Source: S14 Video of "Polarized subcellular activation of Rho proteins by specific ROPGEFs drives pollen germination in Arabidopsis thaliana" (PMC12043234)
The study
The authors film pollen grains germinating in vitro and use mutants and altered proteins to ask what ROPGEFs (GEFs), activators of the small GTPases called ROPs, do in this process.

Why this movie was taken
It belongs to a set testing a conserved serine (S518) in the C-terminal region of GEF8 that can be phosphorylated. Here the serine is replaced by aspartate (S518D), a potential phospho-mimic. The protein is fused at its N-terminus to the yellow fluorescent protein mCitrine, driven by the GEF8 promoter, in plants lacking normal GEF8 (gef8-cΔ1 deletion). Yellow shows where the GEF8 S518D protein is. Single panel, confocal, 40x water objective, pollen on solid germination medium with 24-epibrassinolide at 22 °C. One frame every 30 s; the printed clock runs from -15.0 to 5.0 min, relative to a reference time point set by the authors. Scale bar 10 µm.

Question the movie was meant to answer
How is this GEF8 variant distributed in the pollen grain, and does its distribution change over time?

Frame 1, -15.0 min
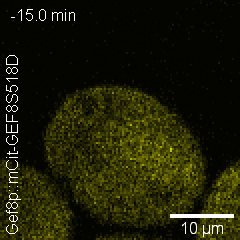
The large vegetative cell of an Arabidopsis pollen grain, which carries the sperm cells inside it, must turn a roughly symmetric body into one with a single growth site. After hydration it selects a patch of plasma membrane where the tube will break through the wall. ROP GTPases mark such sites: GEFs load them with GTP, and active ROPs then direct actin and secretion to that patch. Other work on ROPGEFs indicates that the C-terminal region restrains the catalytic PRONE domain and that phosphorylation there can relieve this restraint. S518D places a negative charge at one such site, testing whether a phospho-mimic GEF8 can still gather at the membrane, and when. Without normal GEF8 in these plants, the tagged variant does not compete with it.

At -15 min the grain has no tube, and GEF8 S518D is spread through its cytoplasm. mCitrine signal fills the interior with no continuous rim or cortical cap, so no polar domain is detectable in this plane. The protein is somewhat more abundant in a broad internal region toward one end, while dimmer pockets are probably vacuoles or other organelles that exclude it. That broad enrichment may simply reflect thicker cytoplasm, and single bright pixels are within noise. Neighbouring grains look similarly diffuse.

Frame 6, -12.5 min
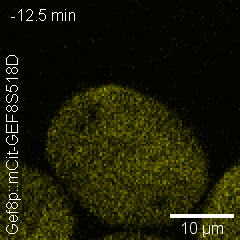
GEF8 S518D stays mainly cytosolic, but its distribution inside the grain becomes more even. The broad internal enrichment seen at -15 min fades gradually over these 2.5 min, until the protein is nearly as abundant in the rest of the cytoplasm. The earlier suggestion that this enrichment reflected thicker cytoplasm fits: streaming of cytoplasm and organelles would probably redistribute a soluble protein on this timescale, whereas a pool anchored to the membrane should hold its place. A slight shift of the grain or focal plane could contribute. The dim pockets also change shape and position, as expected if vacuoles or other organelles are moving.

At the pole beside the most distinct dim pocket, the cortical cytoplasm is slightly brighter at -12.5 min. This could be an early accumulation of the GEF, but it is faint, has no sharp membrane edge and is close to the frame-to-frame noise, so polar recruitment is not established. No tube has emerged.

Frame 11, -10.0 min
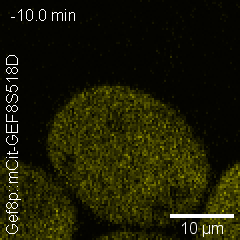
GEF8 S518D remains a soluble, cytosolic protein, and the grain still shows no stable polar domain. The slightly brighter cortical cytoplasm at the pole, noted at -12.5 min as a possible early accumulation, weakens over the following minutes and is no longer distinct at -10 min. It was therefore probably a transient local difference in cytoplasm, or noise, rather than the start of lasting recruitment.

The cell's interior is moving meanwhile. The dim pocket near that pole travels about 4 µm inward, mostly in the first 1.5 min, then roughly holds its place and becomes less distinct. Other dim areas become clearer near the opposite end and along the flank. These are probably vacuoles or other organelles that exclude the GEF, carried by actin-dependent motion, although drifting through the focal plane could also make them appear or fade. GEF8 S518D fills the space they leave, as a mobile cytosolic pool would. At this stage, the phospho-mimic charge does not by itself hold a detectable share of the protein at the membrane.

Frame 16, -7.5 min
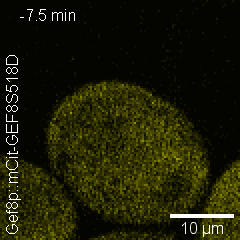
GEF8 S518D is still mostly cytosolic, but the grain's interior is more compartmented, so the protein is less evenly spread than at -10 min. The dim area near the end facing the neighbouring grain, already present at -10 min, persists and becomes a more compact, better bounded pocket from about -8.5 min, while a broad central zone toward the opposite end gradually dims. The protein is relatively more abundant in the cytoplasm beside the pocket and in a peripheral layer around the dimmer zone. Vacuoles or other organelles lying in this plane would probably produce this pattern by displacing cytosol, although a focal shift could contribute.

The peripheral layer is broad and grainy, so it looks more like cortical cytoplasm than protein bound to the plasma membrane. The slightly richer cytoplasm near the pocket end persists over several frames, but extends inward and lacks a sharp cortical edge. It could precede recruitment there, yet no polar domain is established and no tube has emerged.

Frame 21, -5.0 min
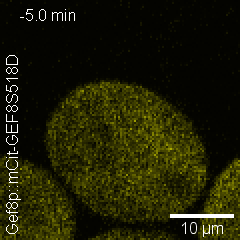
GEF8 S518D is still in the cytosol, now with a gentle gradient across the grain: it is richer in the half toward the pocket end and poorer in the opposite half. The dim central zone becomes more distinct from about -6 min and stays so, while the cytoplasm between it and the flank leading to the pocket end remains the richest region. That region is several micrometres deep and fades gradually inward, so it probably reflects cytosol displaced by vacuoles or other organelles, rather than GEF captured at the plasma membrane.

The pocket near that end persists but is less sharply defined at -5 min, and a small dim pocket at the flank beside the other neighbour, clearest around -6.5 to -6 min, fades. Organelles are probably still moving, or drifting through the focal plane. The peripheral layer seen at -7.5 min is also less distinct, which supports reading it as cortical cytoplasm. The richer side could still bias later recruitment, but no cortical cap or tube has formed.

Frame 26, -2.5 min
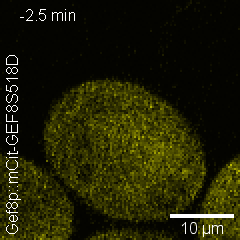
GEF8 S518D remains cytosolic, and its richest region now lies deeper inside the grain instead of building at the cortex. At -5 min the protein was most abundant along the flank leading to the pocket end. From about -3.5 min that enrichment broadens inward, and by -2.5 min it spans the grain's middle and the interior of the pocket half. The dim central zone retreats toward the opposite end and the flank facing the other neighbour. Moving vacuoles or other organelles are probably giving way to GEF-containing cytosol, although a focal shift could contribute.

The pocket itself blurs around -4 min, and dim areas then reappear nearer the adjoining flank, so the organelles there are probably still being rearranged. The inward spread weakens the idea that the richer flank was an early stage of membrane recruitment. With 2.5 min left before the authors' reference point, the phospho-mimic still forms no detectable cortical cap in this plane, and no tube has emerged.

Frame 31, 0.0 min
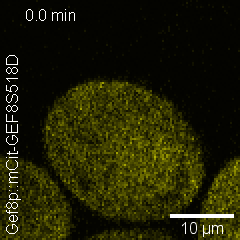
GEF8 S518D reaches the authors' reference point still mostly cytosolic, with no stable cap at the plasma membrane and no distinct bulge or tube. The free flank away from the neighbours may just be starting to swell, but its outward shift, at most about 0.5 µm, is at the limit of what this noisy outline can show. The protein's broad interior enrichment shifts from the grain's middle toward the pocket half, while the cytoplasm at the opposite end, poorest in the protein around -2 to -1.5 min, gradually refills. A mobile pool moving around displaced organelles would probably behave this way, although focal drift could contribute.

The dim pocket close to the pocket end changes shape and is most distinct around -1 to -0.5 min, then partly fills by 0 min. A thin layer of GEF-containing cytoplasm lies between it and the cell edge. This layer looks brighter partly because the pocket beside it excludes the protein, so it is weak evidence for recruitment. If 0 min marks the first swelling at the germination site, then this phospho-mimic has not visibly gathered beforehand in this plane.

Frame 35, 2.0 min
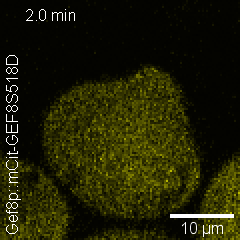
The pollen grain germinates in two steps. From about 0 to 1.5 min the vegetative cell's free flank, away from the neighbours, swells outward slowly by roughly 0.6–1 µm while the rest of the outline does not. Then, between 1.5 and 2.0 min, the same flank jumps about 3 µm further, becoming a blunt bulge about 8 µm wide and 3–4 µm high. Slow yielding followed by a sudden step suggests that turgor stretches a locally weakened wall until it gives way, though no wall or pressure marker is present. The reference point therefore probably lies close to the start of swelling, and overt emergence follows 1.5–2 min later, roughly a quarter turn from the pocket end.

GEF8 S518D enters the bulge with the cytosol but forms no clear cap at its membrane, either while the flank swells or after it jumps. The bulge holds no more protein than the grain's middle, and a few brighter pixels at its apex are within noise. In a companion movie of mCitrine-GEF8 without the mutation, by contrast, the young bulge is about 1.6–2 times brighter than the grain within 2 min of 0 min. In this plane, then, the cell chose its site without visible accumulation of this variant. Other ROPGEFs could mark it, or a small membrane-bound fraction could be hidden beneath the cytosolic signal.

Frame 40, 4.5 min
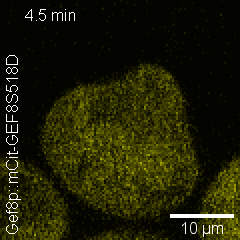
The vegetative cell nearly pauses after its abrupt breakthrough: the bulge lengthens by only about 0.5 µm in 2.5 min, mostly within the first minute, while its tip becomes broader and rounder. The earlier step was thus a brief burst, probably a release of turgor through the weakened wall. Sustained tip growth, which needs focused secretion of new wall and membrane, is not yet evident. This is not by itself a defect: in other work, germinating Arabidopsis pollen first forms a slowly expanding round bulge, and fast tip growth starts only later, on average after about 30 min (PMC4404733).

GEF8 S518D still forms no cap on the bulge membrane. A slight brightening near the apex at 2.5 min and another on one shoulder at 3.5 min do not last, and by 4.5 min the bulge contains less of the protein than the grain's middle. The richest cytosol shifts away from the bulge as a dim area develops at its base from about 3 to 3.5 min. Vacuoles or other organelles are probably moving toward the outgrowth and displacing cytosol, although focal drift could contribute. The pocket at the neighbour-facing end, about a quarter turn from the bulge, stays distinct until 4 min, then partly fills. Emergence therefore does not trigger detectable late recruitment of this variant in this plane.

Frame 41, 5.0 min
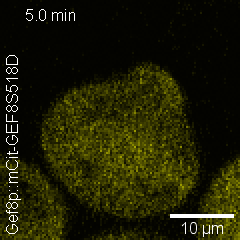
The vegetative cell makes no measurable advance in this last half minute: the bulge keeps its blunt, rounded form, so the outgrowth has still not become a steadily elongating tube.

GEF8 S518D remains cytosolic and richest in the grain's middle. The pocket at the neighbour-facing end, already filling at 4.5 min, is now largely occupied by GEF-containing cytosol, while the dim area at the bulge's base stays, so vacuoles or other organelles are probably still rearranging the cytosol around them. One shoulder of the bulge is slightly richer in the protein than its interior, near where a similar patch came and went at 3.5 min. This layer is broad, off the apex and absent at 4.5 min, so it is not evidence of a lasting membrane cap.

Across the 20 min, this grain germinates without a detectable, lasting polar domain of the phospho-mimic. A negative charge at S518 is therefore not sufficient here for visible recruitment. In a companion movie, unmutated mCitrine-GEF8 forms a bright cortical patch more than 10 min before emergence and then fills the bulge at about twice the grain's level, so this grain clearly departs from that pattern. One grain of each does not prove that S518D impairs recruitment, and a small or out-of-plane membrane pool remains possible.

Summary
A pollen grain must choose one patch of plasma membrane where its tube will break through the wall. In other work, ROPGEFs activate ROPs at such patches, and ROPs then direct actin and secretion there. Here, GEF8 S518D stayed mainly cytosolic throughout the movie. An internal enrichment at -15 min evened out by -10 min, and a faint brightening at one pole around -12.5 min faded within about a minute. Dim areas, probably vacuoles or other organelles that exclude the protein, came and went. Richer cytosol lay along one flank at -5 min and in the grain's middle by -2.5 min, as expected of a soluble pool displaced by moving organelles. No cortical cap preceded the authors' reference point at 0 min. From about 0 to 1.5 min, the free flank swelled slowly by roughly 0.6–1 µm. Between 1.5 and 2.0 min it jumped about 3 µm further, forming a bulge about 8 µm wide and 3–4 µm high, probably driven by turgor through weakened wall. The bulge then gained only about 0.5 µm and did not visibly advance between 4.5 and 5 min, so steady tube growth was not seen.

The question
GEF8 S518D is cytosolic and, in this plane, forms no detectable, lasting polar domain before, during or after emergence. Its distribution does change, but as broad internal shifts (-15, -10, -2.5 min) rather than accumulation at the membrane. The frames at 2.0 and 5.0 min are the most telling: the bulge contains the protein, at about 0.8–0.9 times the grain's level, but has no cap, and the slightly richer shoulder at 5.0 min is broad and off the apex. In the companion movie of unmutated mCitrine-GEF8, a cortical patch reaches almost twice the grain's level around -13 min, and the bulge later holds about twice the grain's level or more. In that of S518A, no such early patch is obvious, and the bulge is about 1.4–1.5 times the grain. The movie thus answers the question clearly for visible recruitment in this grain, and only partly for the variant. It shows one noisy optical plane, and one grain per genotype suggests but cannot prove that S518D impairs recruitment. Aspartate may also mimic phosphorylation imperfectly.

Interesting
1. The flank swelled slowly, broke out in a burst, then nearly stalled. The S518A grain in the companion movie also jumped more than 2 µm in one half-minute and paused, so this is not peculiar to the phospho-mimic. Other work describes a slow bulge phase before rapid tip growth (PMC4404733). Breakthrough and tip growth may be separate steps, the first driven by turgor and the second by secretion. The timing is clear in this grain, but the mechanism is a guess. Faster imaging of a wall dye and a secretory marker, with osmotic shifts, could test it.

2. The bulge formed without visible GEF8 S518D enrichment, on the flank away from neighbouring grains. Another ROPGEF, or a small membrane pool of this one, may mark the site, and contact may bias its position. The first observation is fairly secure, because the same measurement detects enrichment in the unmutated GEF8 movie; the position is a single case. Co-imaging an active-ROP sensor and other GEFs, and mapping sites in isolated and touching grains, would test these ideas.

3. A dim area developed at the bulge base from about 3 to 3.5 min. Organelles, perhaps vacuoles, may move toward the outgrowth and help sustain turgor, although in other work the large vacuole forms opposite the germination site (PMC4404733). Confidence is low because focus may have drifted. A tonoplast marker in z-stacks, with and without an actin inhibitor, would test this.

